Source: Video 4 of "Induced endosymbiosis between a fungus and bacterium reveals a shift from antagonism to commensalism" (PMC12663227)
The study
The authors inject the free-living bacterium Ralstonia pickettii into the cytosol of an endosymbiont-free strain of the fungus Rhizopus microsporus (NH strain). They then repeatedly sort spores that carry bacteria, regrow them and harvest new spores, and ask how both partners fare.

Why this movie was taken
It follows individual spores of the round 20 line (R20 B+), which was passaged by selecting spores with low bacterial load. Spores sit on nutrient agar pads under a spinning disk microscope (100x objective). Grey is brightfield; yellow is the mCherry made by the bacteria, shown as a contrast-adjusted projection of the z-stack. Elapsed hours are printed at top left. The methods give a 15 min interval for up to 16 h and 1 µm z steps; whether these exact settings apply to this file is not stated. A later section is a scan through z layers, with the layer number printed, so it is depth and not time. Scale bars 10 µm.

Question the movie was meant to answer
What happens to the spores and to the bacteria inside them once the spores are given nutrients, and where in the fungus are the bacteria?

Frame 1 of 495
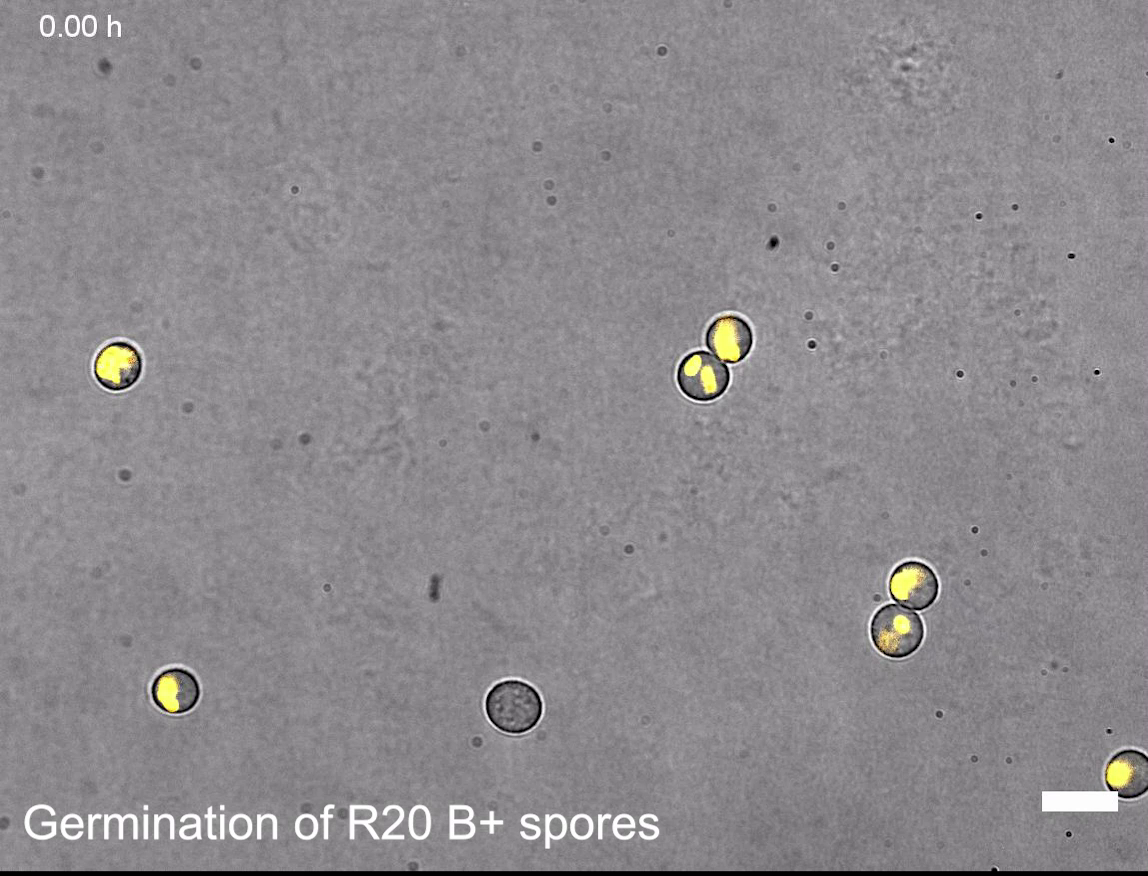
These are asexual sporangiospores of *Rhizopus microsporus*, walled dispersal cells in which metabolism is low and growth is paused. In this fungus, nutrients and water normally restart metabolism: the spore first swells isotropically as it takes up water and remodels its wall, then polarises and pushes out a germ tube that becomes a hypha. Here the cytosol also holds a lodger, *Ralstonia pickettii*, a free-living bacterium placed there artificially. The species is not wholly foreign to this fungus, since one clinical *R. microsporus* isolate carries *R. pickettii* naturally (PMC8926845). Nutrients could therefore wake both partners at once, and the movie tests whether the fungus can outgrow its bacteria, carry them along into the hypha, or be overrun by them.

At time zero the spores are ungerminated, round and about 6 µm across, with no germ tube. Seven of the eight carry mCherry, confined within the spore outline, and none is evident in the surrounding agar. Load varies: one spore of the central pair holds two separate rod-like bodies, probably single bacteria or tight pairs, while others hold a mass filling up to much of the spore. The contrast-stretched projection merges neighbours, so cells cannot be counted. The one spore without signal is probably bacterium-free, and offers an internal comparison for germination.

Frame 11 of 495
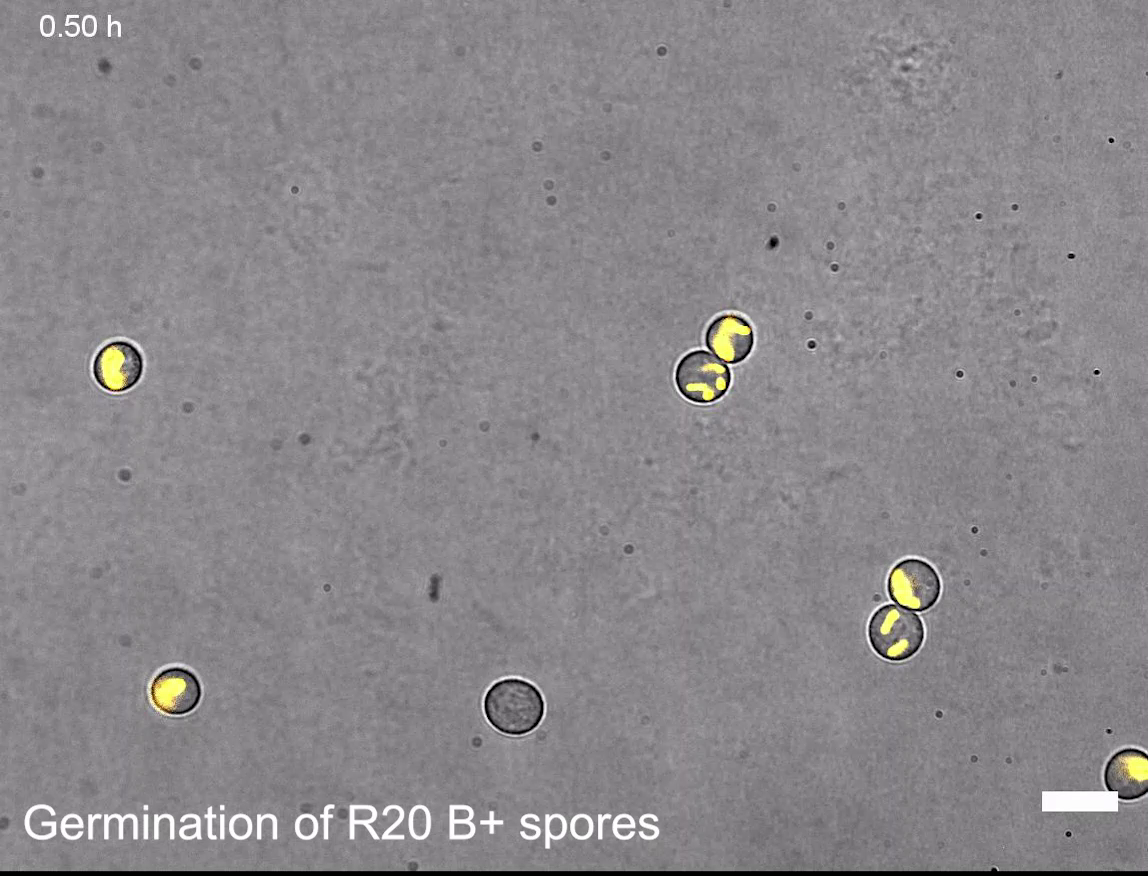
The bacteria are mobile inside their hosts: in every loaded spore the mCherry bodies change position or orientation between the 15 min time points, yet stay inside the wall. The spore interior is therefore fluid enough to let them shift. Cytoplasmic stirring, Brownian motion or bacterial swimming could each drive this, and the sampling is too sparse to tell them apart.

In the lower spore of the right-hand pair, a compact body and a faint patch become one bent mass, then two separate rods. The lower spore of the central pair goes from two bodies to about four smaller ones. Half an hour is short for a full doubling, so its original bodies were probably tight pairs that separated or turned, although completion of divisions already under way is possible.

The fungus has barely begun to respond. A few spores, including the one without bacteria, look slightly wider, consistent with early water uptake, but the change is near the limit of what focus could produce. No spore has polarised.

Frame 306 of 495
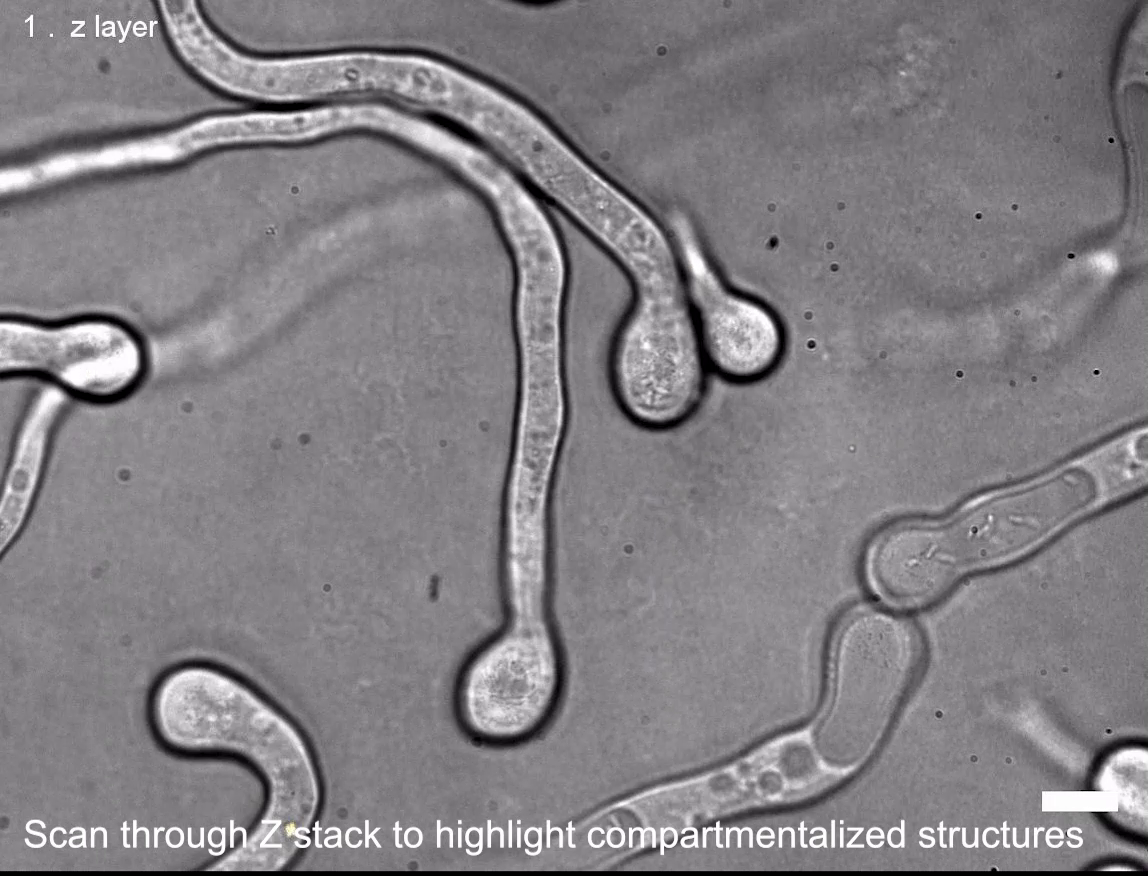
Both partners wake, but the fungus ends ahead. Spores swell to 8 µm or more, then germinate one by one: the upper right-hand spore at 3.75 h, its partner and the lower central spore at about 4.25 h, the mCherry-free spore only at 5 h, the bent and leftmost ones by 5.5 h, and the small upper central spore at 8 h. Bacteria therefore neither block outgrowth nor always delay it. The spore cut by the frame edge swells, but a hypha passing across it hides whether it germinated. Another hypha from outside reaches the leftmost spore at 7.75 h and crosses it.

Bacteria enter germ tubes from about 5 h, and projected mCherry area rises from roughly 85 to 150 µm² by 6 to 7 h. Division is likely, though unpacking of clumps would also add area. It falls to about 55 µm² by 9.5 h and 10 to 30 µm² after 11 h. In the upper right-hand germling, rods remain and keep shifting after losing mCherry; death, lost expression or bleaching could explain this.

The fungus then packs bacteria into round, sharply outlined bodies, probably vacuoles. In the central and bent germlings these shrink from 10 to 13 µm at about 11 h to 5 or 6 µm by 12.75 h, with mCherry inside or at the rim. The mCherry-free spore's clear vacuole shrinks at the same time, so contraction is not a response to bacteria alone. The right-hand spores instead become clear. The lower one's curved front moves about 7 µm down the tube between 12.75 and 15 h, which suits an enlarging vacuole or retreating cytoplasm better than a septum.

The depth scan starting now shows the 14.75 h germlings, and this layer misses most packets.

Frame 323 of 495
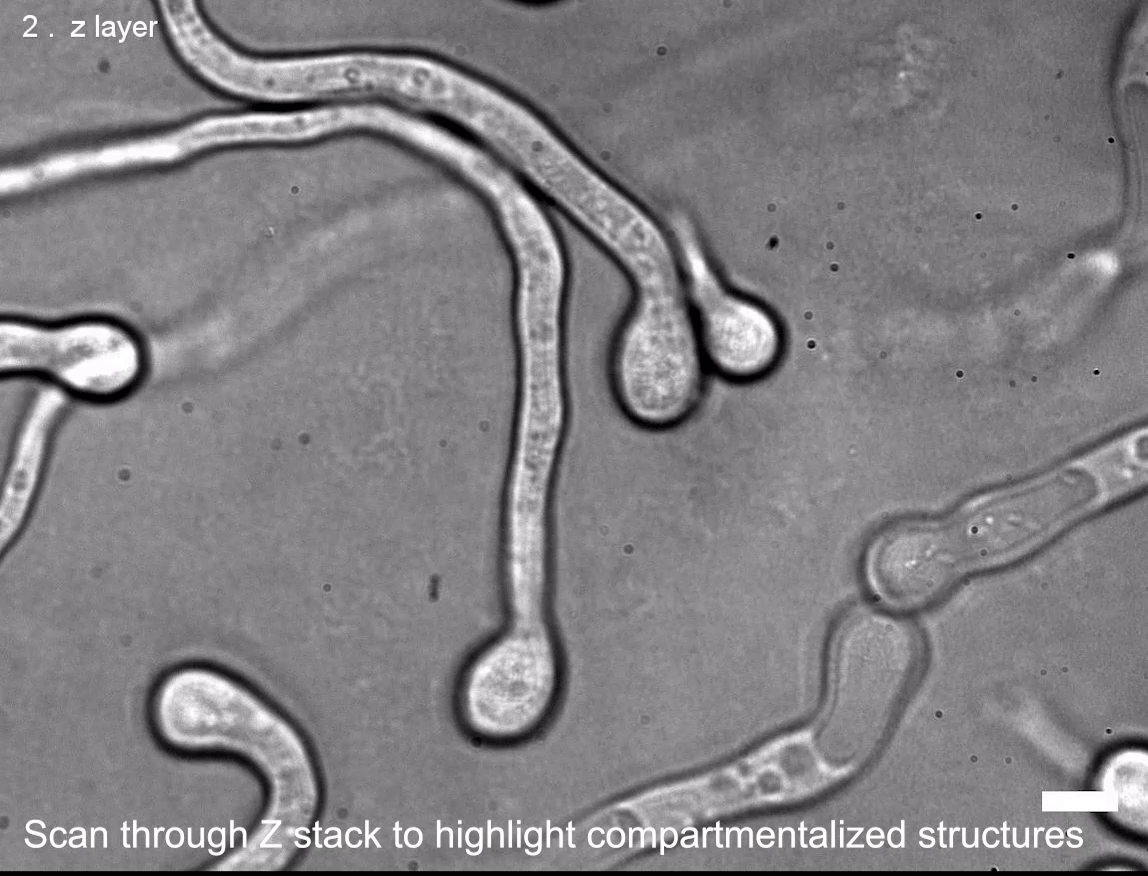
Nothing has happened in time here: focus moves one layer through the same germlings, so the gain is in three-dimensional anatomy. In the right-hand pair, the curved fronts between the clear compartments and the vacuolated cytoplasm hold nearly the same position in both layers. They therefore have some depth and are not just a surface mark. In the lower germling, whose front had been moving down the tube, a large vacuole's membrane fits best; the upper one's front had stayed nearly still, so a septum is also possible there.

The unlabelled rods of the upper germling sit at particular depths inside its compartment. Several sharp rods in the tube base give way to small dots and blurred shapes, while a few remain in the spore body. They occupy the space where mCherry rods faded by about 11 h, so they are probably the same bacteria, but their viability is not settled.

A tiny mCherry spot in the hypha of the bent germling is present in the first layer and absent in the second. It is probably a bacterium or small group that has entered the hypha, now out of focus.

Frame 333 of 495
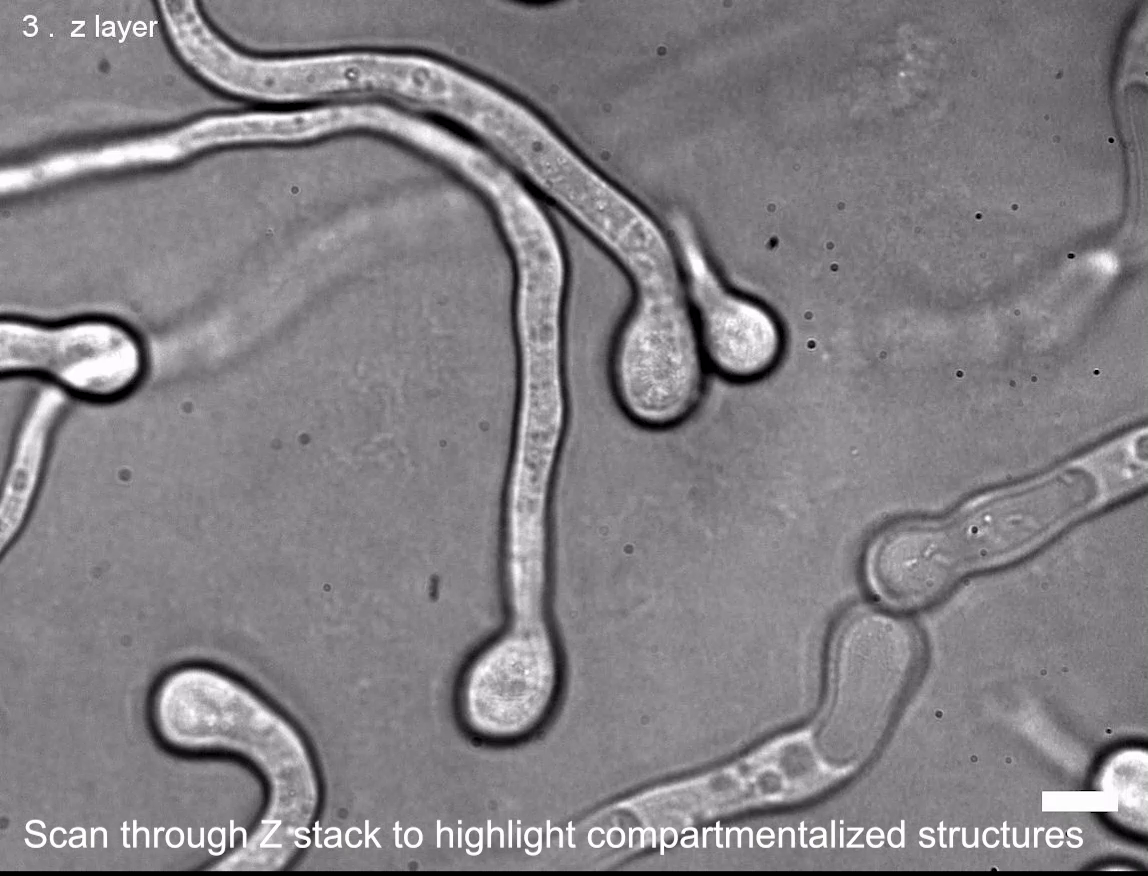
No time passes here: focus moves one layer deeper or shallower through the same germlings, so any difference is anatomy. The clear compartments in the right-hand pair keep their curved fronts against the vacuolated cytoplasm in a third successive layer. The fungus has therefore built, or filled, a boundary spanning much of the hyphal width. The lower front's earlier movement makes a vacuole membrane or cytoplasmic edge more likely there, while a septum remains possible in the upper germling.

In the upper germling, the unlabelled rods in the spore body remain visible while the small bodies in the tube base change from bright to dark-centred. That switch is a focus effect, and it suggests these bodies lie suspended at different heights in the lumen.

The lower spore of the central pair shows fine streaks inside its body, sharper than in the last layer and much as in the first, and a faint line still crosses the hypha just beyond its neck. The streaks may be the bacterial clump seen earlier, but granular cytoplasm could look the same. The line runs beside the place where the neck packet lay, so it may be the blurred edge of that packet's compartment, or another vacuole edge.

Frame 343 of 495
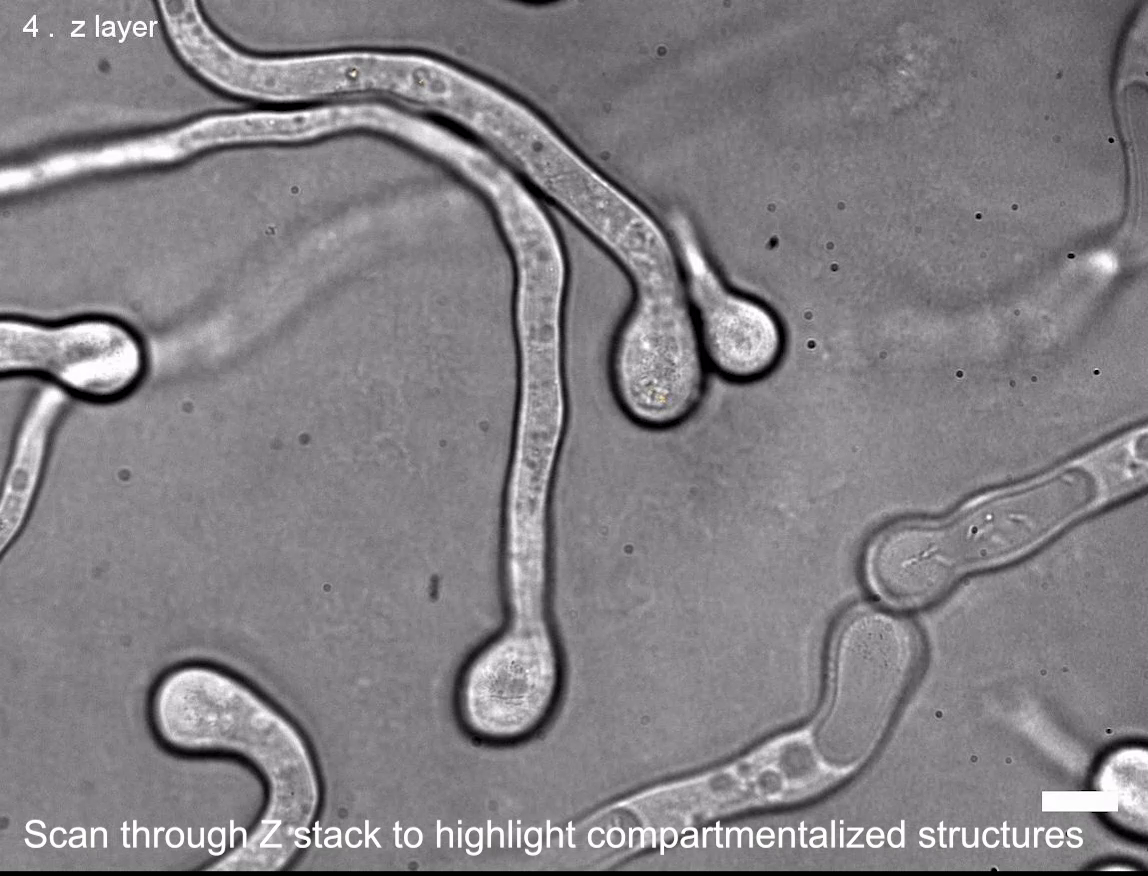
The bacteria in the lower spore of the central pair lie in a restricted part of its depth, which this layer has now reached: a small patch of mCherry appears among fine granules at the end of the spore farthest from the germ tube. That supports some of the earlier streaks belonging to the bacterial clump. Texture alone is weak evidence, though, because the mCherry-free germling with the long hypha has similar dark streaks in its spore body. Two very faint mCherry points also lie far along the central germling's hypha, one on a small ring-shaped body. They may be bacteria carried outward by growth or streaming, but could be autofluorescence.

In the upper right-hand germling, more unlabelled rods sharpen in the spore body and tube base, some near the curved front, still without mCherry. They therefore occupy several depths of the clear compartment. Its boundary persists here, as does the faint line beyond the central spore's neck, making a surface mark less likely. The fungus looks more like the first printed layer here than the second layer did, so the first layers may not be printed in true depth order.

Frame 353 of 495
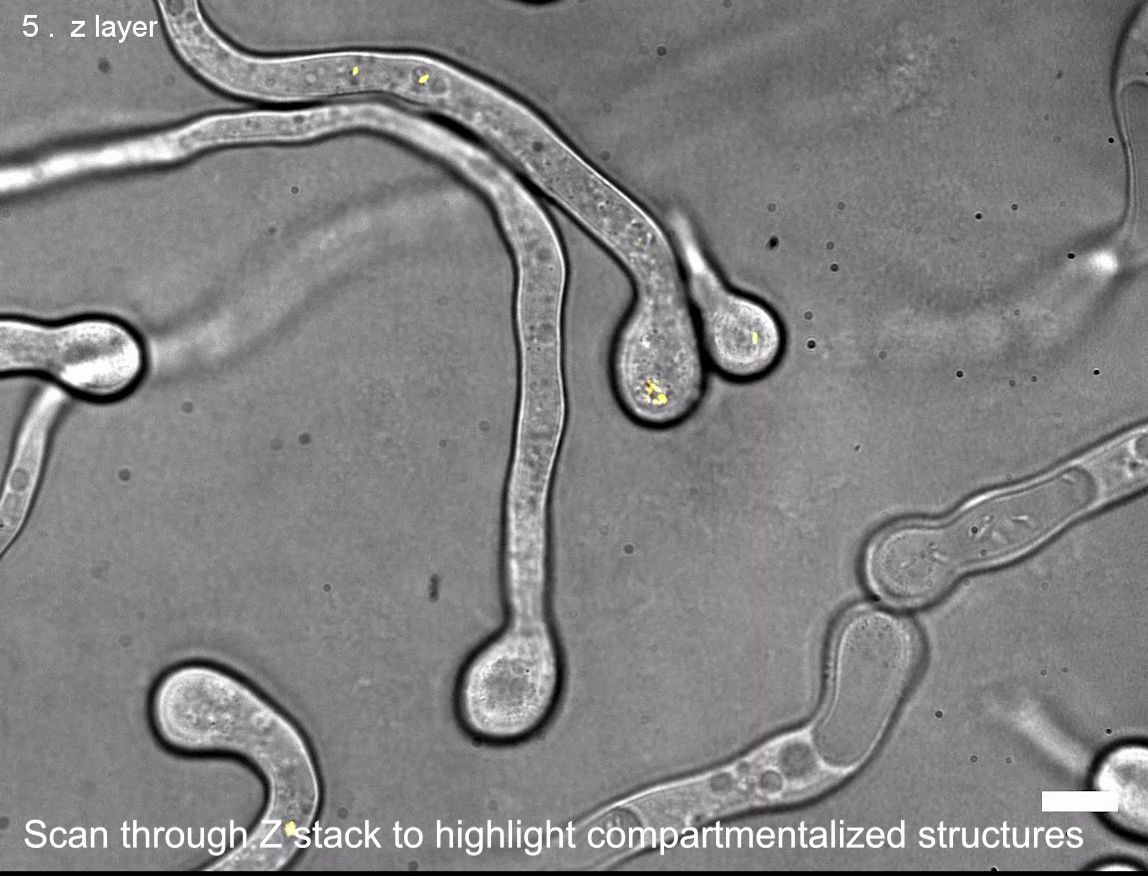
Living *Ralstonia*, or at least mCherry-retaining cells, are in the fungal hyphae as well as the spore bodies. No time passes here; this fifth layer simply reaches the depth where they lie. In the central germling, two short mCherry bodies sit roughly 40 to 50 µm beyond the spore neck. One coincides with the earlier faint point, making autofluorescence less likely. The other lies by a vacuole-like body, though whether inside or beside it is unresolved. Growth or cytoplasmic flow probably carried them there.

Most of this germling's bacteria remain in a tight group at the spore's far end, with only faint specks near the neck. Its smaller partner holds one rod, and the bent germling again shows a hyphal spot.

The right-hand compartments keep their boundaries and unlabelled rods without mCherry, and the long comparison germling stays negative. The faint line beyond the central neck is no longer evident, which weakens the septum reading.

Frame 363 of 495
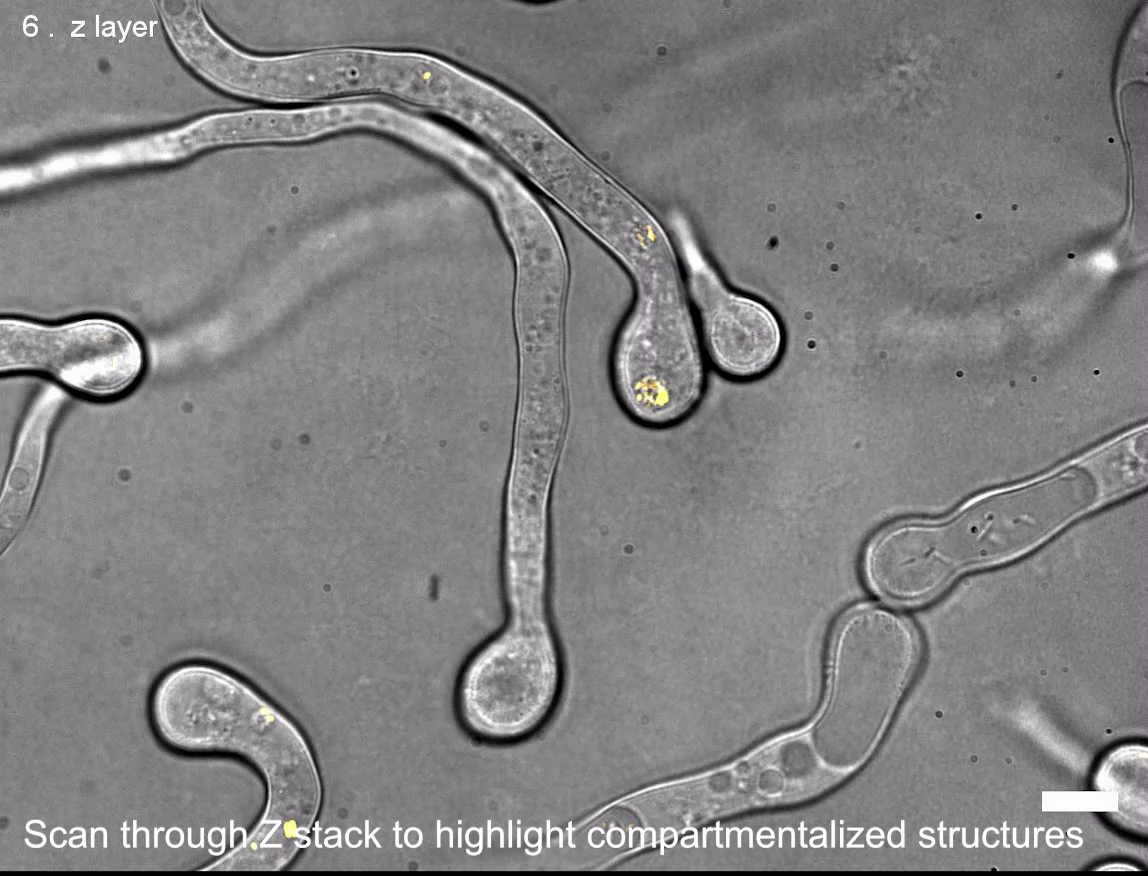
The central germling keeps its bacteria in two separate groups, and this sixth layer cuts through both; again, only depth has changed. At the spore's far end, mCherry broadens into a clump about 4 to 5 µm across with dark gaps, present since the fourth layer, so it is a three-dimensional packet. A second, looser group lies just beyond the neck, where the earlier "faint specks" were evidently its out-of-focus edge. Two packets with almost no signal between them suggest trapping rather than free mixing. No enclosing membrane is resolved in this layer, but the spore-end packet gathered inside a sharply outlined, shrinking round body at 11 to 13 h, so a vacuole is likely there.

Scattered bacteria are thinner in depth: the smaller partner's rod is gone from this layer, as is one hyphal body, which fits single cells or small groups. The bent germling gains a spot near its tube base, beside a pale rounded body.

The upper right-hand germling's rods are sharp here yet still lack mCherry, so poor focus is an unlikely explanation; death, lost expression or bleaching remains possible.

